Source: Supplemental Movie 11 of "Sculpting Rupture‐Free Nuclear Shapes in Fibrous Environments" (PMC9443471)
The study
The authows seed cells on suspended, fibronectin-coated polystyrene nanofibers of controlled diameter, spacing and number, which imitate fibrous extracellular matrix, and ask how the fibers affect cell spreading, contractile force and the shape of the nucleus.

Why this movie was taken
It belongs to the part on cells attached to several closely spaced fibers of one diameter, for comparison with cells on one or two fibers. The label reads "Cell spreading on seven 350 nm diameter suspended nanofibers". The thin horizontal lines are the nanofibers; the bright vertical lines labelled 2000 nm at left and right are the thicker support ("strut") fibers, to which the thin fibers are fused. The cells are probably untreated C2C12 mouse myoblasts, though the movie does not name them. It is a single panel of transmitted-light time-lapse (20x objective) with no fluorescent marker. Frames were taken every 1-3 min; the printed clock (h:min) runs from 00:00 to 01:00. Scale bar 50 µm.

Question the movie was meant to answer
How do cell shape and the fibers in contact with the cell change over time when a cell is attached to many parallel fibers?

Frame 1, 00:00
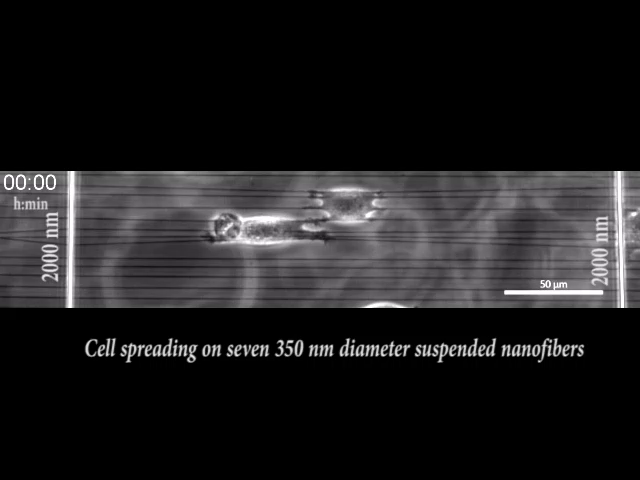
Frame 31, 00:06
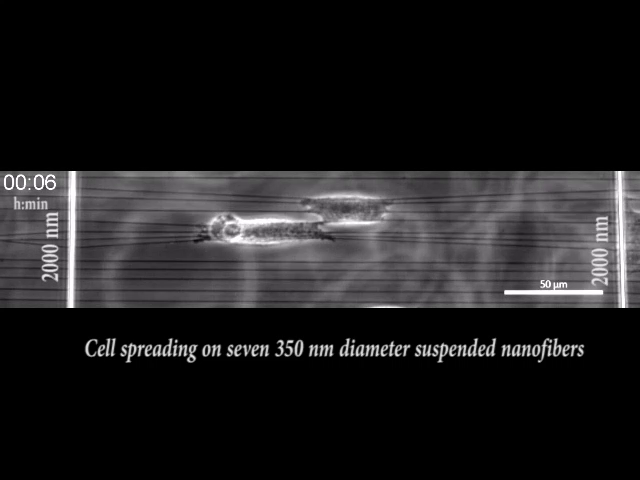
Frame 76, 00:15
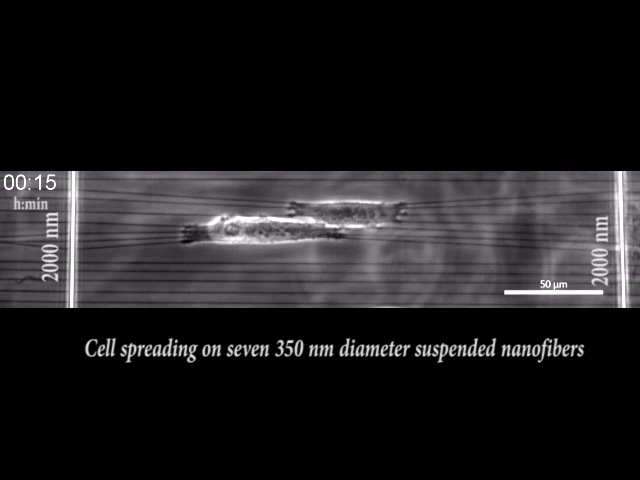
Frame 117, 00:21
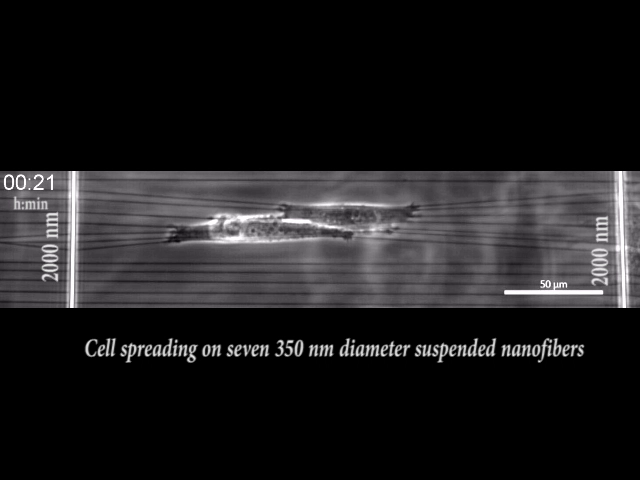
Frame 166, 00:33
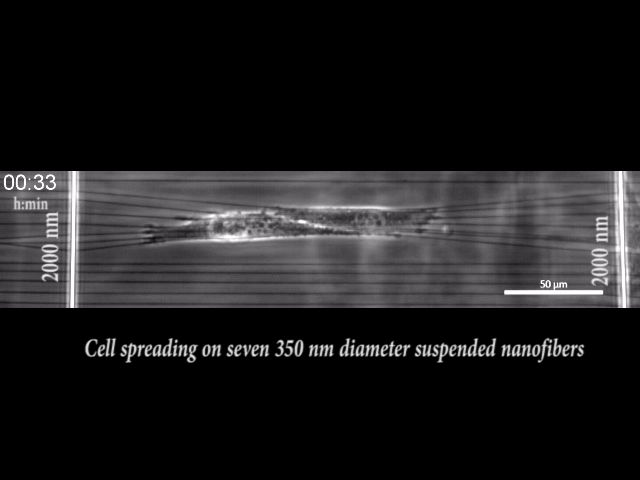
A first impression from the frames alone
The pair takes up every fiber inside its first footprint but none outside it; inward squeezing opens a moat around the bundle. Seen: the two cells together start on seven fibers and end on the same seven. Each outer end goes from about four to seven by adding fibers that the partner already held. No untouched fiber outside the bundle is captured, and the gap between the lower cell margin and the nearest free fiber grows from roughly 8 to 14 µm. Inference: contraction could act as a negative feedback on recruitment, because pulling the outermost fibers inward carries the cell edge away from the next fiber and locks the fiber number set at attachment. The fiber number a cell ends with would then depend on a race between lateral protrusion and squeezing.

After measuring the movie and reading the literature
Two cells share fibers but gain none outside
In one filmed pair of cells, each cell's outer end came to grip fibers first held by the partner while the two fibers just outside stayed untouched for an hour; whether squeezing prevents their capture was not tested.

The proposed cause is untested here: no movie I opened lowers contraction in cells facing free fibers, and the film shows one pair for one hour.

Cells on suspended parallel fibers might gain or lose fibers as they spread. The first reader saw two cells end on the seven fibers they began with, a widening strip beside the bundle, and proposed that squeezing itself stops further capture.

The counting holds. At the start the two cells grip fibers 1-4 and 4-7; after an hour both outer ends carry tips on all seven. Neither of the two adjacent free fibers is taken: both move less than 1 um after drift correction, while held fibers bend 5-7 um in the same images. The widening is only partly right. Just beyond the tips the gap grows clearly at two of four ends (about 10 to 14 and 8 to 12.6 um), slightly at a third, and shrinks from 9.1 to 7.6 um at the fourth; one of two usable margin positions shows no net change.

The mechanism does not follow. Nothing was captured before the gap opened, or where it shrank to near native spacing. A simpler rule fits better: early protrusions follow held fibers, and a fiber joins when it lies against the cell. Three of six captures could be measured, and all three fibers lay about 1 um from the cell beforehand; two of them had first been bent there by 5-7 um. Two results speak against this rule being complete. Fiber 3 lay beside the left cell from the start but was taken only at about 21 min. In Movie 10 a free fiber lay about 1.5 um from the round cell's bright edge, was never taken, and ended about 6 um away, which the reader's idea would also predict.

No outside capture was seen in Movies 10 and 2 either; Movie 8 is weak because its neighbour fiber leaves view.

The source paper uses inward bending to compute force and sorts cells by fiber number, but in the parts read does not report outside capture. Published work points both ways: contractile cells on similar fibers do reach outward and go from three to four and five fibers, while on adhesive stripes inhibiting contraction lets cells contact more stripes. What remains new is small: a description of fiber sharing in one pair. Filming single cells for several hours with and without Y-27632, counting fibers gained against gap, would decide the question.

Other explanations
1) Inward pulling locks the fiber number, as the reader proposed (about 20%). For: widening at 2 of 4 ends here, and modestly (about 5.5-6 to 7-8 um) at all 4 tip positions in Movie 10; the near fiber in Movie 10 left behind; myosin/ROCK inhibition increases stripe contacts on rigid patterns (PMC7511357). Against: no perturbation here; no capture before the gap opened or where it shrank; contractile fibroblastic cells do spread from 3 to 4 and 5 parallel fibers while pulling inward (PMC7374753), the reader's refutation criterion in kind.
2) Too early (about 20%): lateral twines in PMC7374753 were counted over 2 h in already elongated cells; this film stops at 1 h of spreading.
3) Pre-existing spacing (about 8%): the lower gap was already the widest. Against: the upper gap is about 6 um, like gaps inside the bundle.
4) Artefact (about 2%) for fiber positions: excluded by drift correction and the bent-fiber control. The halo margin is a weak measure and also moves as a cell flattens.

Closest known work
Nearest: PMC7374753 (opened), same fiber system, C2C12 among its cells. Same: cells pull parallel fibers inward. Differs: cells reach outside fibers by twines and lateral protrusions and go from 3 to 4 and 5 fibers, with force rising (about 282, 451, 505 nN).
PMC7511357 (opened in passages). Same: gaps limit spreading, and blebbistatin plus Y-27632 lets cells contact more stripes, which is the core of the reader's idea. Differs: patterned stripes on a surface, not suspended fibers pulled inward.
PMC6414652 (opened in passages): contraction recruits fibers toward cells, the opposite sign. Baker 2015 is cited there; I did not find or open it.
Left as new: only the description, in one pair, of two adjacent cells coming to share each other's fibers while the outer two stay free.

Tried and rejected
Phase-halo margin: unreliable where dim, and at x=340-380 before the right cell reached f7; secondary measure only. Dark-line peak finding gives ringing peaks near bright edges and text; values kept only where they match enlarged images. An apparent shrinking gap in Movie 10 (9 px) was a spurious peak; the image shows about 16 px. First script failed on an import. Searches for Baker 2015 did not return it. My earlier statement that uncaptured fibers never came near a cell was wrong for Movie 10 and is withdrawn.

